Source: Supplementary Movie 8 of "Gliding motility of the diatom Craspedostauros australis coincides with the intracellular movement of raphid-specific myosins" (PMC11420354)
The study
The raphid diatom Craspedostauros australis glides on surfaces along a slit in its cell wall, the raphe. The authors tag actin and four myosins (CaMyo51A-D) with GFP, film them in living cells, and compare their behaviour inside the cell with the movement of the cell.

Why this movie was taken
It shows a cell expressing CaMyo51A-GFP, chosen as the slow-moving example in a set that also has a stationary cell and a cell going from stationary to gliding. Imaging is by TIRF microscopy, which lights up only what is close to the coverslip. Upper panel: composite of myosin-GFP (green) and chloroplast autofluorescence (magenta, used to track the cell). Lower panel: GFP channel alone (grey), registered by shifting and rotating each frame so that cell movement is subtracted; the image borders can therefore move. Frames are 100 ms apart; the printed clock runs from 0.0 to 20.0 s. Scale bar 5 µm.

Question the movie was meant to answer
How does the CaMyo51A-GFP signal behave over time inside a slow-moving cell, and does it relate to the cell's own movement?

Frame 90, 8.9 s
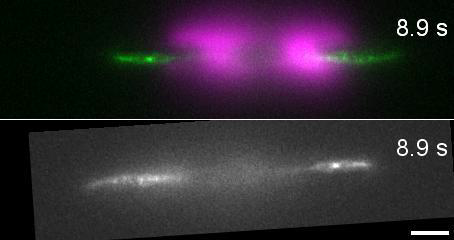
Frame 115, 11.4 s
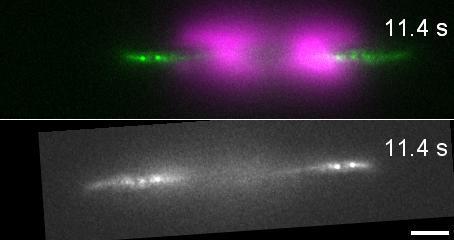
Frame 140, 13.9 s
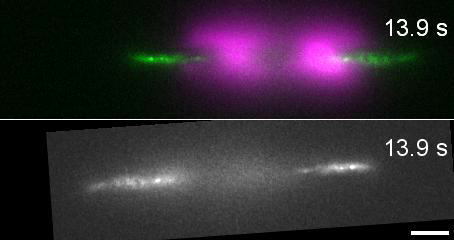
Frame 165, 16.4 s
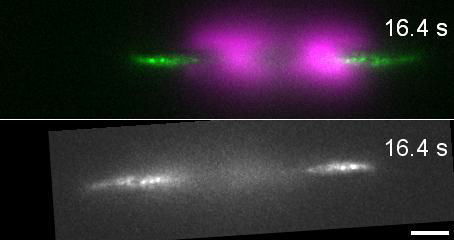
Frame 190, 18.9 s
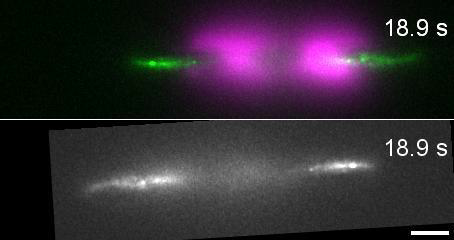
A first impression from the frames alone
CaMyo51A clusters run in opposite directions in the same raphe branch, overlapping in time. Seen: one spot runs centreward (forward, with the cell) from about 10.1 to 12.6 s. A fainter spot nearer the cell centre starts toward the rear pole at about 12.3 s and runs until about 16.5 s. Other spots in that track barely move. A registration error would shift all spots together, so it cannot produce opposite motion. Established: in the usual model, motors driving gliding should run rearward in the cell. Inference: the branch may hold actin of mixed polarity or two oppositely oriented bundles, or the forward clusters may be carried by another myosin, by membrane or by a vesicle. Only three runs occur, in one cell, so the movement is firmer than its cause.

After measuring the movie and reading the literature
Slow diatom myosin spots moving both ways
In one slowly gliding diatom, two glowing patches of the motor protein CaMyo51A crept forward and a third later crept backward in the same half of the cell; they were not shown to move oppositely at the same moment, and the paper already describes such two-way motion.

The claim that spots run in opposite directions at the same time is not supported here. A strict tracker found opposite motion in one branch in 0 of 14 windows in this movie, 0 of 23 in Movie 7 and 0 of 14 in Movie 9. I did not test it on simulated opposite pairs, so brief crossings may be missed. What remains is narrower: 3 slow runs, 2 forward and 1 rearward, in the trailing half of 1 cell.

The registered panel is turned about 180 degrees from the composite, so its right-hand branch is trailing, as the reader said. One cluster creeps toward the cell centre at 0.82 um/s from 10.2 to 11.2 s, slows, and stands still by about 12.4 s. A fainter one then travels toward the rear pole at 0.32 um/s from 12.6 to 16.5 s. Registering the composite independently on the chloroplasts gives 0.83 and 0.32, with a leading-branch reference almost still. Faulty registration does not explain this. An earlier forward run, at 3.2-5 s, also survives.

From 12.3 to 13.3 s the forward cluster has no measurable motion; after 13.5 s both go rearward. Whether the rear cluster already moved at 11.6-12.4 s cannot be decided. The runs mainly follow one another.

Elsewhere the support is mixed. Movie 7 has short tracks both ways (9 and 15 of 89), Movie 9 almost only one way (1 and 13 of 39), actin none (0 of 115). Two bright Movie 9 neighbours move in step, so shared drift or relinking is possible there. Movie 3 is too diffuse to track. CaMyo51B streaks one way.

The paper already reports long, slow CaMyo51A runs in both directions, citing Movies 7-9, draws these runs in Supplementary Fig. 10b, and plots velocities of both signs in Fig. 4 (37 measurements, 11 cells). Its text also says spots often pass one another, which I did not reproduce in the movies. It leaves actin polarity open and suggests class-V-like transport. PMC11962607 cites it for bidirectional myosin movement.

The movement is seen. Its cause is untested: actin polarity, two-colour imaging and inhibitors are needed and are not in this movie. The cell also changes speed during the runs, so tilt effects keep a small chance.

The only unmentioned detail in the passages read is that 2 of 2 forward-running spots later drift rearward. One of them nearly vanishes between the two phases, and recoil would suffice. Interest is low.

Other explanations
1. Registration or drift (about 3% for this movie): a leading-branch reference stays still and an independent registration agrees. Not excluded for the paired spots of Movie 9; there the two cell halves' shifts do not correlate (-0.19), a weak test.
2. Sequential brightening at fixed sites, or tilt/contact changes in TIRF (about 8%): the cell speeds up near 11 s and slows after 12 s and the rear spot brightens as it runs. Against: mostly small fit errors and smooth displacement; strict actin null 0 of 115. An earlier loose actin null reached 0.5 um/s, through weak peaks.
3. Mixed-polarity or two antiparallel bundles (about 30% as the cause): listed by the authors; actin polarity unmeasured. The test needed, polarity by decoration or tomography, cannot be run here. Sequential runs do not require it in one place at one time.
4. Carriage by another motor, membrane or vesicle (about 40%): needs two-colour imaging or inhibitors, not available. Later rearward drift of the forward spots fits it or recoil.
5. CaMyo51A as the gliding motor (under 5%): slow, two-way, uncoordinated with the cell.

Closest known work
PMC11420354 (source, opened): same movie, kymograph and claim of two-way motion; its claim of spots passing one another was not reproduced as simultaneous opposite tracks here (0 of 51 windows in three movies). Left as new: only the rearward drift of forward-running spots, unmentioned in passages read. PMC11962607 (passages read): cites the source for bidirectional movement of tagged myosins; no myosin imaging of its own in those passages. PMC13056149 (passages read): same diatom, path curvature; no CaMyo51A passage returned. PMC3953408 (passages read): mitochondria move both ways on circular actin bundles in Arabidopsis root hairs; analogy only, different organism and cargo.

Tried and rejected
Structure-tensor slopes: weak separation of the main movie (36% beyond 0.15 um/s) from actin (20%). Loose 3-s actin slopes reached 0.5 um/s; superseded by the strict tracker. Centroid tracker jumped by pixels; replaced by Gaussian fits. Loose tracks in Movies 7 and 9 relink at crossings; not used for simultaneity. Straight-path search for an earlier rear run: differences of 0.2-1.2 grey levels from a static path, undecided. Right part of the leading-branch kymograph spoiled by the printed clock. Movie 3 half-shift test spoiled by the clock too.

